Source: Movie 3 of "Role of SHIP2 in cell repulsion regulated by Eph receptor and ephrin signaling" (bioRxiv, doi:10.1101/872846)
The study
The authors use human HEK293 cell lines that stably overexpress either the receptor EphB2 or its membrane-bound partner ephrinB1. The two proteins bind when the cells touch and can signal into both cells. The authors knock down the phosphoinositide phosphatase SHIP2 with siRNA in one line or the other and examine how the cells respond to contact.

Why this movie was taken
It is one of a set of low-density time-lapse movies comparing untreated pairings with SHIP2 knockdown in either line. Here EphB2 cells (green, SHIP2 not knocked down) are mixed with ephrinB1 cells treated with SHIP2 siRNA (magenta). The colours are cell tracker dyes that mark which line a cell belongs to; they do not report signalling or SHIP2 level. Magenta is a recoloured red dye. Single panel, two colours merged. The methods give one image every 3 min; no clock or scale bar is printed in the frames.

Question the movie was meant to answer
How do the shape, processes and movement of each cell type change, if at all, before, during and after contact between a green and a magenta cell?

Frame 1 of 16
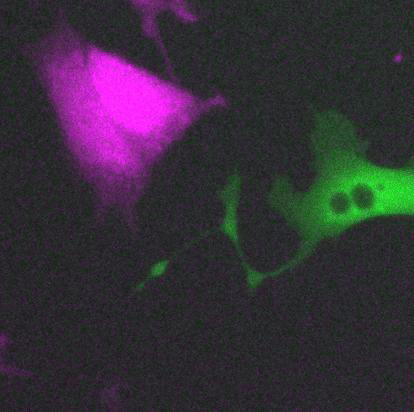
Two HEK293 lines are about to test what happens when a receptor cell meets a ligand cell. EphB2 and ephrinB1 both sit in the plasma membrane, so they can bind only where the cells touch. In other systems, binding clusters them and sends forward signals into the EphB2 cell and reverse signals into the ephrinB1 cell. These signals act on actin and adhesion, and often end in retraction and repulsion. SHIP2 converts PI(3,4,5)P3 to PI(3,4)P2, lipids that help control protrusion. Here it is depleted only on the ephrinB1 side, so the movie probes whether that loss alters either partner's response, although judging this needs the control movies.

For now the EphB2 cell is apart from the ephrinB1 side, so this is the pre-contact state. The EphB2 cell is spread and multipolar: it extends a broad lamella, a smaller lobe toward its neighbours, and a long, thin, bent process with swellings and a flattened tip. A faint strand seems to link this process to a more distant swelling, probably a stretched branch or retraction remnant. The two round dye-excluding areas in its body are perhaps vacuoles. The SHIP2-depleted ephrinB1 side is probably two adjoining cells, since a brighter, angular cell with a short process pointing toward the EphB2 cell meets a dimmer outer cell along a sharp step in dye, with a notch at its upper end. Their tapered, frayed edges are consistent with substrate attachments.

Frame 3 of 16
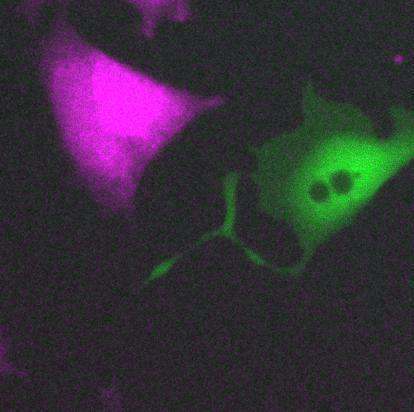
The EphB2 cell is spreading and moving toward the SHIP2-depleted ephrinB1 pair over about 6 min, with no visible contact yet. Its two separate lobes widen and merge into one thin, continuous lamella facing its neighbours, and the cell body, marked by the paired dye-excluding areas, follows. Branched actin polymerization, probably driven by Rac, would push such a sheet forward while new adhesions hold it. This may be ordinary exploration, since nothing here shows attraction to the ephrinB1 cells.

The long process is being remodelled too: its pointed bend slides inward and straightens into a spindle-shaped swelling, as if an attachment let go under tension. The branch to the distal swelling thickens, which favours a connected, cytoplasm-filled branch over a retraction remnant.

The ephrinB1 pair changes less. The inner cell keeps its process toward the EphB2 cell while the pair's frayed far edges draw in, and another ephrinB1 cell loses a thin strand that had reached the pair's upper edge. These retractions occur without visible EphB2 contact, so they set a baseline for later responses; contact between ephrinB1 cells could contribute, since this line also shows weak repulsion of its own kind (PMC5550979).

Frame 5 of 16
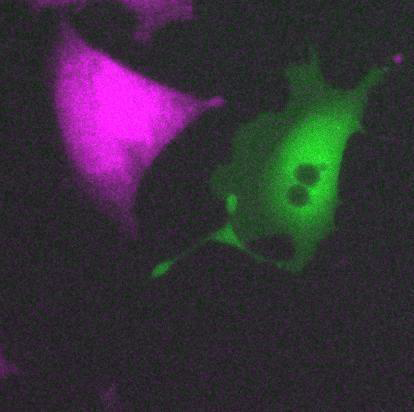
The EphB2 cell lets go at its rear and shifts its body forward, still before any visible contact with the SHIP2-depleted ephrinB1 pair. Its broad rear arm first thins to a strand ending in a swelling; within another 3 min the swelling is gone from view and only a tapered spike remains. Myosin II contraction and adhesion release probably drive this, though whether the swelling was reabsorbed or shed is unclear. The body swings upright, turning its paired dye-excluding areas together, while the lamella advances until it reaches or overlaps the cell's own upright branch. That branch shortens to a bead and its junction widens, suggesting slackening as cytoplasm is drawn back.

The outer ephrinB1 cell draws in its far side, while its partner keeps the process toward the EphB2 cell, now slightly knobbed, and the pair's lower end tapers into a longer point. A gap remains, so these shape changes are not evidence of a contact response.

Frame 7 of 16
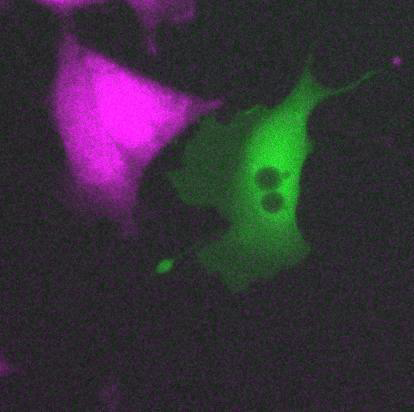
The EphB2 cell is crawling steadily toward the SHIP2-depleted ephrinB1 pair, and its lamella now reaches the underside of the inner cell's process. At their dim edges the membranes are nearly touching or just touching, so first contact cannot be confirmed. Neither side visibly recoils.

Adhesion and contraction seem coordinated across the EphB2 cell. Its body, marked by the dye-excluding areas, keeps pace with the front, while the trailing arm thins to a curved thread and the upper lobe narrows to a spike, as expected if anchored tails are stretched before release. Within the first 3 min the upright branch and its bead disappear and the gap enclosed by the long process fills. In the next 3 min a second lamella spreads over the old junction, leaving a faint strand to the distal swelling, and pushes the cell's lower edge out by about the width of one dye-excluding area. The cell probably reuses its own process as spreading area. A second direction of advance therefore opens before contact can be confirmed.

The ephrinB1 process holds its reach but loses its knob and fades. This thinning began before clear contact, so it need not be ephrin signalling.

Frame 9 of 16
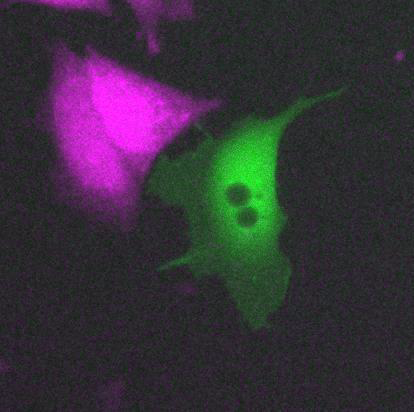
The EphB2 cell has now most likely made first contact, and the result is local withdrawal rather than whole-cell recoil. Its lamella meets the flank of the SHIP2-depleted ephrinB1 pair within 3 min, and 3 min later the lamella tip still lies against it, shifted toward the lower end. The upper margin pulls back from the process, leaving a thin strand apparently tethered near its base, probably a retraction fibre held by residual adhesion, perhaps EphB2–ephrinB1 bonds. Forward signalling through RhoA could produce such a retreat, but so could ordinary lamella turnover.

The EphB2 body still moves inward as its trailing arm loses the side spike and shortens, but it also begins to shift toward the free lower side. The lobe already growing there keeps advancing at a similar pace, so this new direction is not clearly a product of the contact. The distal swelling flattens into a tapered spike continuous with the cell, so that branch is being reabsorbed.

The ephrinB1 side keeps its process and shows no clear retreat at the contact. Paired upper points and a sharper internal cleft now mark its two adjoining cells more clearly.

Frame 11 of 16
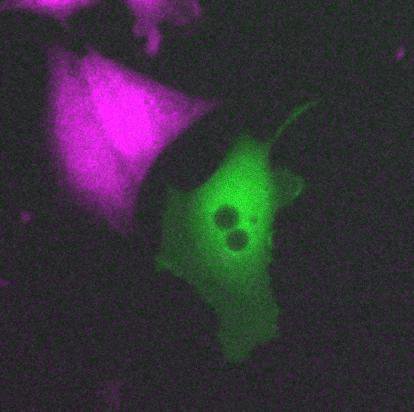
The EphB2 cell has broken contact with the SHIP2-depleted ephrinB1 pair, and its body now moves mainly along the lower lobe rather than inward. Within 3 min its contacting lamella shrinks to a small ruffled lobe, the tethering strand disappears and a gap opens; by 6 min that lobe is largely absorbed into a lower side lamella. This fits a contact-triggered collapse: in untreated EphB2 cells of this system, 84% of collisions with ephrinB1 cells end in collapse, though contacts last 25 min on average (PMC5550979), much longer than here. Forward signalling probably favours RhoA-driven contraction over Rac-driven protrusion at the contact, after the EphB2–ephrinB1 bonds are cleaved or internalised, but spontaneous lamella turnover could look similar.

Protrusion continues away from the contact. The lower lobe, which was growing before contact was clear, lengthens at about its earlier pace, so the contact removed the competing front rather than visibly creating a new one. A rim-thickened lobe appears on the outer side, and the dye-excluding areas follow downward. The body slides past its neighbours rather than reversing straight back, and its upper arm thins to a strand as that end draws in.

The ephrinB1 side barely moves, keeping its process and smooth flank, so the visible response is one-sided.

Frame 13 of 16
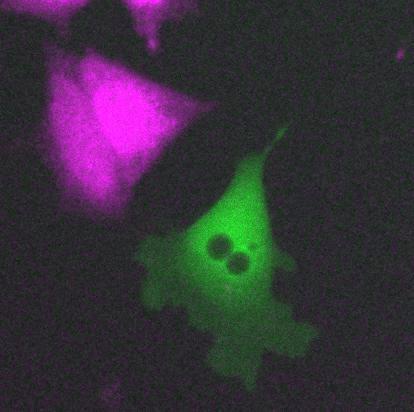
The EphB2 cell is now clearly polarised and crawling away along its new axis, so the change of direction is sustained. Its underside fans into several thin lobes, probably Rac-driven actin sheets. The body moves down behind them, carrying the dye-excluding areas, mostly in the second 3 min. The opposite end narrows into a cone and its trailing strand shortens, as expected if myosin II contracts the rear while adhesions release. The rim-thickened outer lobe collapses within 3 min, leaving only small ruffles there. A faint speck of ephrinB1-line dye is now detectable over the cell just below the dye-excluding areas and moves with them; it could be transferred material or debris.

Avoidance is not complete: the side lamella first pushes close to the lower end of the SHIP2-depleted ephrinB1 side, without clear re-contact. Its upper margin then slips away and it splits into two lobes.

The ephrinB1 side now changes a little: its lower point shortens and blunts, and its concave flank straightens, while its process persists. Delayed reverse signalling could do this, but similar retractions occurred before contact.

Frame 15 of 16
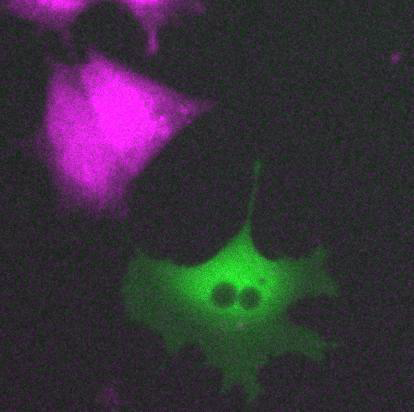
The EphB2 cell keeps withdrawing from the SHIP2-depleted ephrinB1 side, now mainly by pulling in its rear. The cone collapses to a low peak over 6 min and the body follows, carrying and levelling the paired dye-excluding areas; this is the body's fastest travel so far, about 1.6 times that of the previous 6 min. EphB2 cells in this system do migrate faster for a time after meeting ephrinB1 cells (PMC5550979), but a released rear alone could also speed the body up. The trailing strand's tip slides inward during the first 3 min, then nearly holds its place while the strand lengthens and thins, as expected of a retraction fibre still anchored to the substrate as myosin II probably draws the body away.

The front barely advances and breaks into narrow points with bays between them, so the cell is changing from an elongated migrant to a wide, multipolar shape. A new lobe grows on the outer side. Toward the lower ephrinB1 end, the two side lobes widen and merge, without visible re-contact. Any repulsion therefore no longer suppresses protrusion on that whole side.

The ephrinB1 process persists, now with small bright spots nearby, perhaps dye-rich vesicles; they cannot be taken as ephrinB1 endocytosis. The outer cell's upper point shortens while a thin process from another ephrinB1 cell reaches that corner, so contact within the ephrinB1 line is a possible cause.

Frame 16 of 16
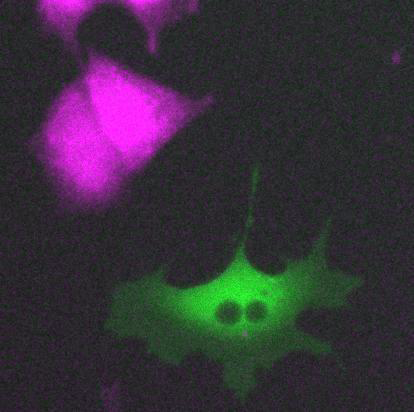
The EphB2 cell ends the movie still drawing its body away from the SHIP2-depleted ephrinB1 cells while spreading sideways. The dye-excluding areas move down and the rear peak sinks, but the trailing strand's tip nearly holds and the strand lengthens and beads, supporting an anchored fibre stretched by contraction. The lowest front tip does not advance. Instead, the side lobe widens beneath the ephrinB1 pair while its upper edge withdraws, and the outer lobe extends and sends up a spike. Protrusive actin is probably now shared among competing fronts.

The cleft between the two ephrinB1 cells opens at its upper end: one bears the process, the other most of the lower end. The latter rounds as its outer corner and lower edge draw in, while the neighbouring ephrinB1 cell's process thickens and reaches the cleft. Because this rounding coincides with contact within the ephrinB1 line and comes about 20 min after the EphB2 cell let go, it is weak evidence for a delayed response to EphB2. The process narrows and its bright spots disappear.

Overall, brief contact was followed by local EphB2 withdrawal and departure, while the ephrinB1 pair stayed in place. In the untreated pairing, an ephrinB1 cell touched by an EphB2 process drew into an arc and moved about one cell width over the next eight frames. That contrast fits weaker ephrinB1 repulsion after SHIP2 loss, but one encounter each cannot establish it.

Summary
EphB2 and ephrinB1 are membrane-bound, so they can signal between these cells only at contact; in other systems their binding alters actin and adhesion. At 3 min per frame, the EphB2 cell first spreads a lamella toward two adjoining SHIP2-depleted ephrinB1 cells and releases its rear (0–12 min). It crawls until membranes nearly touch at about 18 min, by which time a second lamella is already pushing out along its free lower side. Contact is most likely at 21–24 min, when its lamella lies against their flank; by 24 min its upper margin has pulled back, leaving a strand tethered near their process. By 27 min the contacting lamella has shrunk and a gap has opened. The cell then moves its body along the lower lobe and away (36 min), fastest at 36–42 min as its rear collapses. By 45 min it is broad and multipolar, with a stretched rear fibre. Rac-driven protrusion was probably lost at the contact and kept elsewhere while myosin II pulled in the rear. The ephrinB1 cells stay put and keep their process, although their lower end gradually draws in.

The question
Partly. Before clear contact (frames 1–7), the EphB2 cell advances and remodels its long process. During likely contact (frames 8–9), it withdraws locally without whole-cell recoil. Afterwards (frames 10–16), it separates, moves away and spreads, although its side lobes still protrude. Its turn is only partly attributable to contact, because the lower lobe was advancing at a similar pace beforehand. The ephrinB1 cells hardly translocate: after contact the pair shifts by less than a tenth of a cell width. Their process persists, while the lower partner blunts and rounds, mainly in frames 13–16, when another ephrinB1 cell also touches the pair; outer edges had already retracted before contact. In the untreated pairing (Movie 1), an ephrinB1 cell touched by an EphB2 process reshapes and moves about one cell width within eight frames. The authors describe this movie as showing repulsion of EphB2 but not of SHIP2-depleted ephrinB1 cells, and the sequence fits that. One encounter cannot separate it from ordinary motility or establish a SHIP2 effect.

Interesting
1. A speck of ephrinB1-line dye becomes detectable over the EphB2 cell at frame 12, after contact, and travels with the body below the dye-excluding areas to frame 16, so it is probably carried by the cell. Membrane patches and whole Eph–ephrin complexes can pass between cells during repulsion (PMC6781437), but dyed debris also drifts through this dish. Confidence in transfer is low. Confocal imaging with tagged ephrinB1 and a binding-deficient EphB2 would test this.

2. The EphB2 cell's lamella spreads over its own long branch, which is then absorbed (frames 5–9). Old processes may supply membrane and adhesion sites for advance. The absorption is fairly clear, but the reuse is a guess. Imaging paxillin and a membrane marker would test it.

3. Two round dye-excluding areas and a smaller one stay together throughout as the body moves, while the pair changes orientation. They are probably vacuoles carried with the cell's interior, since most cells in these movies show no such holes, as they would if nuclei excluded the dye. I am confident they persist, but less sure what they are. DNA and lysosome dyes would distinguish these possibilities.

